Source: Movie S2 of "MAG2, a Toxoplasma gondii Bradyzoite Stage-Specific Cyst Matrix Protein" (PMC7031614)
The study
The authors characterise proteins of the cyst matrix, the material around the slow-growing bradyzoite parasites inside a cyst, and use fluorescence recovery after photobleaching (FRAP) to measure how such proteins move.

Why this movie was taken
It is a representative FRAP experiment on an in vitro cyst of the Pru strain, grown in human foreskin fibroblasts and induced to bradyzoites for 4 days (pH 8). Red is MAG1, a previously known cyst wall and matrix protein, tagged at its own gene with mScarlet. Green is GFP driven by the bradyzoite LDH2 promoter, in the parasite cytosol, used as a soluble mobile control. The three panels appear to be red, green and merge. The purple circle marks the bleached area. Three images were taken before bleaching with 488 and 561 nm lasers, then one every 2 s for about 1 min at 37°C. The printed clock runs from 0 to 56 s; playback is 1 frame per second. No scale is given.

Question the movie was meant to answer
Does MAG1-mScarlet fluorescence return to the bleached area, and how does it compare with GFP?

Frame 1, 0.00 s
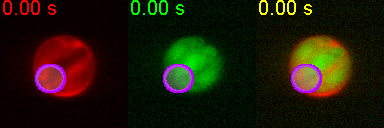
A bradyzoite cyst, the slow-growing form of Toxoplasma, sits inside a host fibroblast (unlabelled here). The parasites live in a vacuole whose membrane they have remodelled into a glycan-rich cyst wall, and secreted proteins fill the matrix between them. From other work, MAG1 is released through dense granules and accumulates in both matrix and wall. LDH2-driven GFP stays in the parasite cytosol, so its expression shows that these parasites have switched on a bradyzoite gene.

The two markers are partly complementary: MAG1-mScarlet outlines much of the cyst edge and forms bands through the interior, while an elongated MAG1-poor zone coincides with strong GFP, probably a bradyzoite body. Matrix thus appears to run between packed parasites, though out-of-focus light blurs their borders.

Bleaching will test whether unbleached MAG1 can move in from neighbouring matrix or wall. Free molecules should refill the spot within seconds; molecules bound into a network should not. GFP shows how a soluble protein behaves, but each parasite's plasma membrane limits its supply, so a wholly bleached bradyzoite could stay dark.

The cyst appears unbleached: both proteins still fluoresce inside the target, which covers the cyst periphery and adjacent interior.

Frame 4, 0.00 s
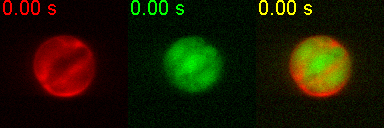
The cyst has not been bleached yet: MAG1-mScarlet and GFP keep the same distribution, and the only difference is that the target marker is gone, leaving the tissue beneath it in clear view. The printed clock still reads zero, so this sets the baseline but says nothing about how either protein moves.

The target holds a MAG1-rich stretch of cyst edge, probably wall plus the matrix just under it, and some dimmer interior. GFP is weak at that edge and rises inward, as expected if parasite bodies stop short of the wall. Along the lower border too, MAG1 extends beyond GFP, which supports a parasite-poor layer at the periphery.

Recovery here will therefore mix MAG1 from wall and matrix, which may differ in mobility. GFP inside the target appears continuous with signal outside it, so partly bleached bradyzoites could probably refill from their own cytosol, although blur hides where one parasite ends.

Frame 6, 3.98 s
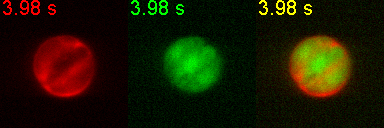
The cyst holds a steady state over these 4 s. MAG1-mScarlet keeps its bright edge and diagonal interior bands, GFP stays strongest in the MAG1-poor zone between them, and neither marker shows a bleached hole. The three readings, 0, 2 and 4 s, fit the three pre-bleach images.

The parasites hold their places, so movement of whole bradyzoites is unlikely to mimic bleaching or recovery on this timescale. Stability of the pattern does not mean MAG1 is immobile: molecules could be exchanging constantly between matrix and wall with no net change, which is why bleaching is needed. Slight differences in brightness between frames are too small to read as protein moving.

At one edge of the cyst, a notch in the GFP outline coincides with a MAG1-rich patch in every frame. This is probably a matrix-filled gap between neighbouring parasites, and it supports the idea that matrix between the bodies connects with the peripheral layer.

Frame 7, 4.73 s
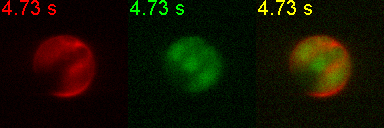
The laser has just destroyed fluorescence in one sector of the cyst. The proteins are presumably still there, but their tags are dark, so any signal that returns should come mainly from unbleached molecules moving in. MAG1-mScarlet falls to about 15% of its earlier level across the target, and lower still in the wall, while the far side keeps about 92% and the cyst keeps its outline, so the cyst has not visibly ruptured or collapsed.

MAG1 in the wall fades over a similar stretch at both cut ends of the hole, and the matrix fades gradually around the target too. This probably reflects bleaching beyond the target more than early exchange, though one reading cannot separate them.

GFP drops to about 29% in the target and also to about 60% in the rest of the cyst, far more than MAG1 loses there. The elongated MAG1-poor body that points into the target is darker along its whole length than the parasites flanking it. Mobile GFP probably passed through the beam during the bleach, draining the unbleached cytosol of parasites that reach into the spot. Stray bleaching or a short-lived dark state of GFP may add to this, because even distant parasites dim.

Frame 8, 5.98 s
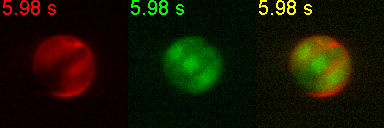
GFP is already returning to the bleached sector, about 1 s after the bleach: it climbs from about 29% to 58% of its earlier level, though it stays dimmer than the neighbouring parasites. The likely source is unbleached cytosol in bradyzoites that straddle the bleach edge, since a small soluble protein can cross a parasite-sized cell in about a second. Cytosolic bridges could also contribute, since bradyzoites in cysts up to about 6 days old are reported to be connected two by two (PMC5477499), but none can be seen here.

Diffusion alone does not explain everything: parasites outside the sector brighten too, from about 57% to 75%, whereas donors should dim. Some GFP probably entered a reversible dark state during the bleach. The sector still gains relative to the rest of the cyst, which supports real movement, partly mixed with this rebound. About a quarter of the GFP outside the sector has not come back, so drainage through the beam or lasting stray bleaching is also real.

MAG1-mScarlet rises only from about 15% to 18% in the target. The wall stays dark across the gap, so MAG1 exchanges far more slowly than GFP, and the small step could itself be dark-state recovery.

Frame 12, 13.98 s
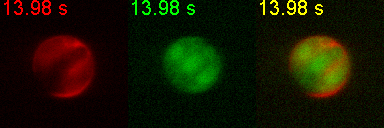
GFP keeps redistributing inside the cyst, but more slowly than in the first second after the bleach. The bright centre of the elongated MAG1-poor body falls from about 74% to 69% of its earlier level, while its far end rises from about 61% to 68% and the bleached sector from 58% to 66%. GFP has therefore evened out along this body in both directions. The parasites on either side of it started higher and dim only slightly. Total GFP in the cyst stays nearly constant meanwhile, so imaging bleaching explains little of the dimming and the donors are probably losing GFP to their neighbours.

Free GFP should even out within one parasite in about a second, so a phase lasting several seconds hints at a bottleneck. Exchange through a narrow bridge between paired bradyzoites is one possibility, but blur hides any such connection.

MAG1-mScarlet gains only faintly, reaching about 20% in the target about 9 s after the bleach, while the bright wall still stops at nearly the same place beside the gap. Most MAG1 here is therefore probably held in a network or bound to wall material, with a small mobile fraction or some tag recovery on top.

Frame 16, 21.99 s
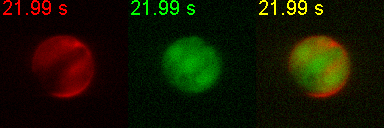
GFP continues to even out among the bradyzoites, but the change over these 8 s is small. The bleached sector climbs from about 66% to 69% of its earlier level and a flanking parasite region dims a little, while the centre hardly changes. Fast mixing within connected cytosol is probably over, leaving slow exchange across narrow bridges or from parasites above and below. The cyst's total GFP does not fall, so imaging bleaching of GFP is minor.

A small GFP-poor patch appears inside the bleached sector, lagging the rest of it. The same place held at least as much GFP as its surroundings before the bleach, so a GFP-excluding organelle or matrix gap is unlikely. It may be part of a parasite poorly supplied with unbleached cytosol, but it is faint enough that noise still shapes its outline.

MAG1-mScarlet keeps rising very slowly in the target, to about 21% of its earlier level about 17 s after the bleach, while MAG1 elsewhere fades slightly under imaging. The wall gap and the interior bands persist, so most MAG1 is held in place in both wall and matrix on this timescale, with at most a small share moving.

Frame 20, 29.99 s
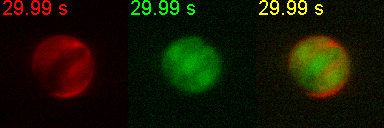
The cyst has settled into a near-plateau: over these 8 s neither protein shows a large net shift in the bleached sector. GFP there remains dimmer than in the central bradyzoites, but it was about half as bright before the bleach too. Measured against its own starting level, the sector now holds nearly 90% of the share kept by the rest of the cyst. Most of the visible contrast is therefore the original arrangement of parasite bodies, and only a small deficit is left from the bleach. Any remaining exchange must be too slow to see clearly over this interval.

The GFP-poor patch in the last note loses its rounded outline and varies from reading to reading, so it should not be taken as a sealed-off parasite.

MAG1-mScarlet holds near 21% in the target about 25 s after the bleach, slightly above the 15% left by the laser, and the surviving wall ends at nearly the same place. Neighbouring MAG1 is plentiful, so supply is not the obvious limit; binding within the wall and matrix remains the likelier explanation, although parasite bodies could also obstruct matrix routes.

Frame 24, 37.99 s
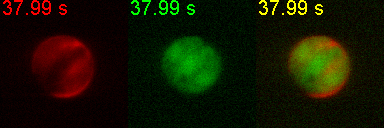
The cyst stays at its plateau: neither protein shows a net shift in the sector beyond the flicker between readings. GFP still peaks in the central bradyzoites, in nearly the same proportion to the bleached sector as before the bleach. A GFP-poor patch recurs there in about the same place and has regained less than the rest of the sector, so a real local deficit is likely even though its outline is unreliable. A poorly connected parasite fits better than a gap between bodies, since the place was not GFP-poor before.

MAG1-mScarlet stays near 22% in the target about 33 s after the bleach. The wall's cut ends do not visibly advance into the gap, and the neighbouring MAG1 bands dim slowly along with the far side of the cyst, which fits imaging bleaching better than loss into the gap. GFP refilled much of this sector within seconds. MAG1-mScarlet is larger, but size alone should slow a free, compact protein only modestly, so binding or a dense matrix mesh is the likelier cause. The comparison is imperfect, because GFP moves in cytosol and MAG1 outside the parasites.

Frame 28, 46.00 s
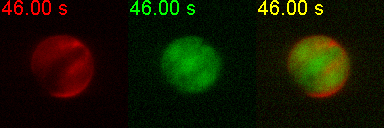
The cyst remains at its plateau, with no net movement of either protein that stands out from the flicker. GFP looks slightly more even among the bradyzoites at the last reading, but the readings just before it keep the earlier contrast, so this could be noise or a small focus change rather than renewed exchange. The bleached sector stays dimmer than the central parasites, as it was before the bleach.

MAG1-mScarlet still leaves a clear gap in wall and matrix about 41 s after the bleach, with the target near 21% of its earlier level. The gap edge has not moved visibly during this interval, so there is no sign of steady MAG1 creep along the wall. If much of the MAG1 exchanged with a half-time of 10 to 20 s, strong refilling should be obvious by now. Most of it is therefore probably retained for longer than this, while the faint gain made in the first 20 s leaves room for a small mobile fraction.

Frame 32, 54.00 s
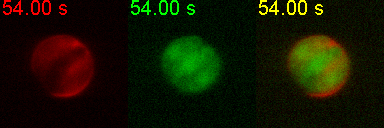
The cyst is still at its plateau about 49 s after the bleach, with no net movement of either protein beyond the flicker. GFP keeps its peak in the central bradyzoites and stays dimmer in the bleached sector, close to the pre-bleach pattern. The slight evening-out noted at 46 s does not continue, so it was probably noise. The GFP notch still sits against the same MAG1-rich patch, so the parasites have held their places and shifting bodies are unlikely to have hidden any recovery.

MAG1-mScarlet does not refill the gap beyond its early, faint gain: the target stays near 21% while the rest of the cyst fades slowly under imaging. The wall ends close to where it did just after the bleach, and the interior bands persist. In this cyst, then, soluble GFP refilled much of the sector within seconds, while most MAG1 stayed put for nearly a minute, probably bound into wall and matrix material. Turnover over many minutes, or replacement by newly secreted MAG1, would be too slow to see here.

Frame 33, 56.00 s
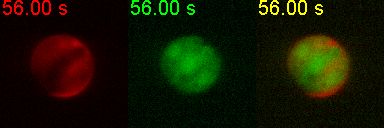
The cyst ends the recording at its plateau: over these 2 s neither protein moves by more than the flicker between readings. GFP still peaks in the central bradyzoites and is dimmer toward the bleached sector, but this is largely the pattern it had before the bleach. Against their own starting levels, the sector now stands at about 71% and the rest of the cyst at about 77%. About 51 s has therefore nearly evened out the bleach deficit, and the contrast that remains mainly reflects how parasite bodies are packed. The overall level stays low because part of the cyst's GFP was lost during the bleach.

MAG1-mScarlet still leaves the gap in the wall and adjoining matrix clearly dark, at about 21% of its earlier level against 15% just after the bleach. The movie's answer is therefore a large GFP return within seconds and a MAG1 return that is slight at most. Most MAG1 is probably held in place, but this cannot tell binding to wall or matrix partners from trapping in a dense mesh. Whether the slight gain is a small mobile pool or tag recovery would need a fixed-cyst control, and slow turnover would need longer recording.

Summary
A Toxoplasma bradyzoite cyst holds parasites in a matrix inside a wall. MAG1-mScarlet marks wall and matrix; GFP marks parasite cytosol. From 0 to 4 s the pattern was steady. By 4.73 s the laser had cut MAG1 to about 15% and GFP to about 29% of their earlier levels in one sector. GFP had also fallen to about 60% in the rest of the cyst, including along an elongated MAG1-poor body that points into the target. At 5.98 s GFP in the sector was back to 58%, partly by a cyst-wide rebound. By 14 s it had evened out along that body. Flanking parasites then lost GFP slowly while the sector crept to about 71%, against 77% elsewhere. The sector still looks dimmer mainly because it was dimmer before the bleach.

MAG1 behaved differently. The target rose only from 15% to about 21%, mostly by 22 s, while MAG1 elsewhere faded slowly under imaging. The wall gap and interior bands persisted to 56 s. Most MAG1 is probably retained by binding or a dense mesh. The parasites and cyst kept their arrangement, so large movements do not explain the difference.

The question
MAG1-mScarlet returns only slightly. Over about 51 s it regains roughly 8% of the bleached signal, or about 15% if scaled to the fading rest of the cyst. GFP, scaled the same way, regains about half its deficit in the first second or so and about 80% by the end. The contrast is clear, but MAG1's true mobile fraction is not: its first small step could be tag recovery rather than transport, and some GFP return is also rebound. Roughly a quarter of the cyst's GFP never came back, which caps its absolute recovery. GFP is a cytosolic control, not a matrix one. The study's companion movie of secreted mScarlet without MAG1 fills that role: it refills its spot to about 77% of the remaining level in about a second, so this matrix lets a small protein through. One cyst per condition is shown.

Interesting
1. GFP evens out along one elongated body in about 10 s, then more slowly with its flanks. Bradyzoites may share cytosol through narrow bridges; in vitro cysts up to about 6 days old are reported to be connected two by two (PMC5477499), and this one is at 4 days. Confidence is low to moderate, because parasite borders are blurred and one cell could straddle the target. Bleaching one whole, membrane-labelled parasite and watching its neighbours would test this.

2. GFP dims far from the target at 4.73 s, then partly rebounds. GFP is known to enter a reversible dark state during bleaching (PMC4169462). In companion movies a separate parasite-containing object near the bleached cyst dips and returns, while a more distant one hardly dips, which fits stray light better than a low reading of the whole frame. I am confident of the dip, less so of its cause. Bleaching fixed cysts would separate photophysics from diffusion.

3. MAG1's faint gain appears in the middle of the target as well as at its edges. A small mobile matrix pool could coexist with retained MAG1; reversible tag darkening is the main alternative. In the companion tachyzoite movie MAG1 returns much further, to about two thirds of the surrounding level, so its retention is probably a property of the cyst matrix rather than of MAG1 alone. Separate wall and interior bleaches, followed for many minutes alongside fixed cysts, would show which part moves.

